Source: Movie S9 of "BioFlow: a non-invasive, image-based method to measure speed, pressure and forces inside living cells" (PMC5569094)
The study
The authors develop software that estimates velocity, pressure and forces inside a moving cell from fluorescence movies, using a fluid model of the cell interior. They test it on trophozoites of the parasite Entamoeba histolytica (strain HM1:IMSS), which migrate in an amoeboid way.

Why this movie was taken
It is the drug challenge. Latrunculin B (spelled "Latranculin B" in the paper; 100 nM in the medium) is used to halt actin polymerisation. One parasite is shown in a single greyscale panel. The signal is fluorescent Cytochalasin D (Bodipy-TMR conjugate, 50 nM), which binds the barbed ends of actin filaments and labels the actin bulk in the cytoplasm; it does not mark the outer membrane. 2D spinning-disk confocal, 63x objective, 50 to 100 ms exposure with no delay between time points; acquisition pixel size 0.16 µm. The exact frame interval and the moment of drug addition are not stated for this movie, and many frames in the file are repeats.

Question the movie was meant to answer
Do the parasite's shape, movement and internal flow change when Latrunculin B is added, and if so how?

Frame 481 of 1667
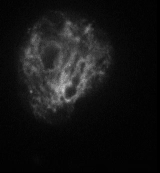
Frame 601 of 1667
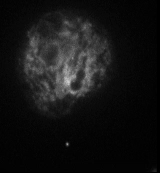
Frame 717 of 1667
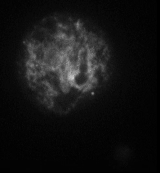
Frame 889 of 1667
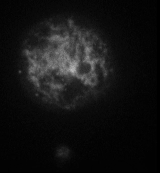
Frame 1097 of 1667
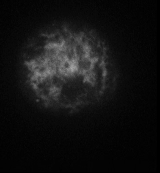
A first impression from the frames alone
Drifting labelled bodies may date a medium or drug exchange near the onset of rounding. Seen: no free bodies are visible in the sampled frames before about 476. A faint one appears at 476-481, a compact one at 571-619, a larger one at 601-999 and others at 1305-1513. They drift the same way, toward the vacuole side, and the larger one then curves forward along that flank. Over the same period (476-601) the streaks stop tilting and begin to swing back, and the cell starts to round for good. Inference: the bodies may record added or flowing medium, giving an independent clue to the unstated time of drug addition. They would also place the front stall (253) and much of the gel-like phase before the drug. Convection or debris arriving by chance could look the same.

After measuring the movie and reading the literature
Drifting specks do not date the drug
In this one movie, glowing specks really do drift past the parasite in one direction from about frame 427, near the time its inner streaks swing back, but the paper's figure shows the movie's opening image as already after the drug, so the specks cannot mark when the drug was first added.

The proposal was that glowing bodies drifting behind this amoeba record the addition of Latrunculin B near frame 476. Tests that cannot be run come first: there is no acquisition log, no tracer and no second Latrunculin movie. Everything below is one cell in one movie.

The bodies are real. About eight cross the field and every drifting track goes left, but the first is visible from about frame 427, not 476. Before that the medium looks empty, and a pasted copy of the faintest early body was recovered in 145 of 150 trials. The emptiness is still weak evidence: the cell blocked up to 40% of the rear band, and a quiet start that long would happen about 7-9% of the time by chance even in full view.

The second half of the observation is mixed. The streaks do what the reader said: their tilt grows to about 25 degrees at 460-476 and then swings back. That counts against treating the timing as meaningless. Rounding, however, does not begin there. The cell loses its elongation smoothly from about frame 241 to 770, and internal motion is back to baseline by 379 with no later burst.

The source paper decides the question of the drug. Figure 6a prints the movie's opening image on the 'after' side of the drug arrow, and its legend says so. The text describes measurement immediately after addition, one last slow protrusion, then rounding. The movie's single burst, starting at 193 and peaking at 214, matches the single rise in the black Latrunculin trace. So the stall at 253 and the gel-like phase follow the drug, contrary to the reader's inference. The exact moment of addition remains unstated.

Untreated cells offer a partial control. In Movie S4, six of six tracks drift rightward relative to the cell. In Movie S8 no stream is obvious by eye, but it could not be measured. So labelled bodies can drift without Latrunculin, seen in 1 of 2 movies.

What is seen: bodies, a common direction, a streak reversal and smooth rounding. What is untested: what the bodies are, what moves the medium, and why the streaks turn back. Loose debris in slow flow is the likeliest account. A second disturbance of the dish at about 400-430 would tie the bodies to the reversal and is not excluded, at about one chance in ten. The rounding is expected: the same dose in the same strain has been reported to make these cells more spherical.

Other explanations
1. Drug first added near 476 (reader). About 0.02. For: bodies from about 427, streak reversal near 476. Against: Fig. 6a's post-drug label, smooth rounding and an earlier end of internal motion. It survives only if the figure is mislabelled.
2. A second disturbance of the medium (top-up, mixing) at about 400-430. About 0.10. For: clustering of arrivals; streak reversal soon after. Against: no background step, no burst of internal change after 450, bodies still arriving to 1516, no mention in the text passages read.
3. Bodies shed by this cell. About 0.03. Against: A, B, D and several later ones first appear at image borders. Shedding by other cells upstream is not excluded.
4. Stage or camera motion. Rejected: at these times the cell centroid moves about 1-3 px per 100 frames, the bodies 30-90.
5. Codec ghosts. Rejected for the bright bodies; compression could hide faint earlier ones.

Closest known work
Nearest: PMC5569094 (source, opened) gives the order drug, last protrusion, rounding. PMC5986921 (opened, passages): same strain, latrunculin B 100 nM for 15 min; after latrunculin B and jasplakinolide most actin aggregated inside the cells and trophozoites became more spherical; no live drift or drug timing. PMC10217974 (opened, passages): live E. histolytica imaging, nothing found on latrunculin. Not opened, search text only: PMC9650183 and PMC12052212 on extracellular vesicles, in the first under about 600 nm, far smaller than body D. Left as new: only an unexplained streak reversal in one cell, and debris that the paper does not comment on.

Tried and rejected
Failed: first detection run gave no output; S8 tracking picked up overlay vectors. Rejected: detections at 124-163 (cell tail). Looked for and not found: background step, new rounding onset or burst of internal motion at 476. Looked for and found, against my reading: streak reversal at about 476. Stage drift in S4 tested by subtracting the cell's velocity: all 6 tracks stay rightward. No exact repeats among kept (every third) frames, though compression noise could mask them. Cannot be run: acquisition log, bead or dye tracer, a second Latrunculin movie.

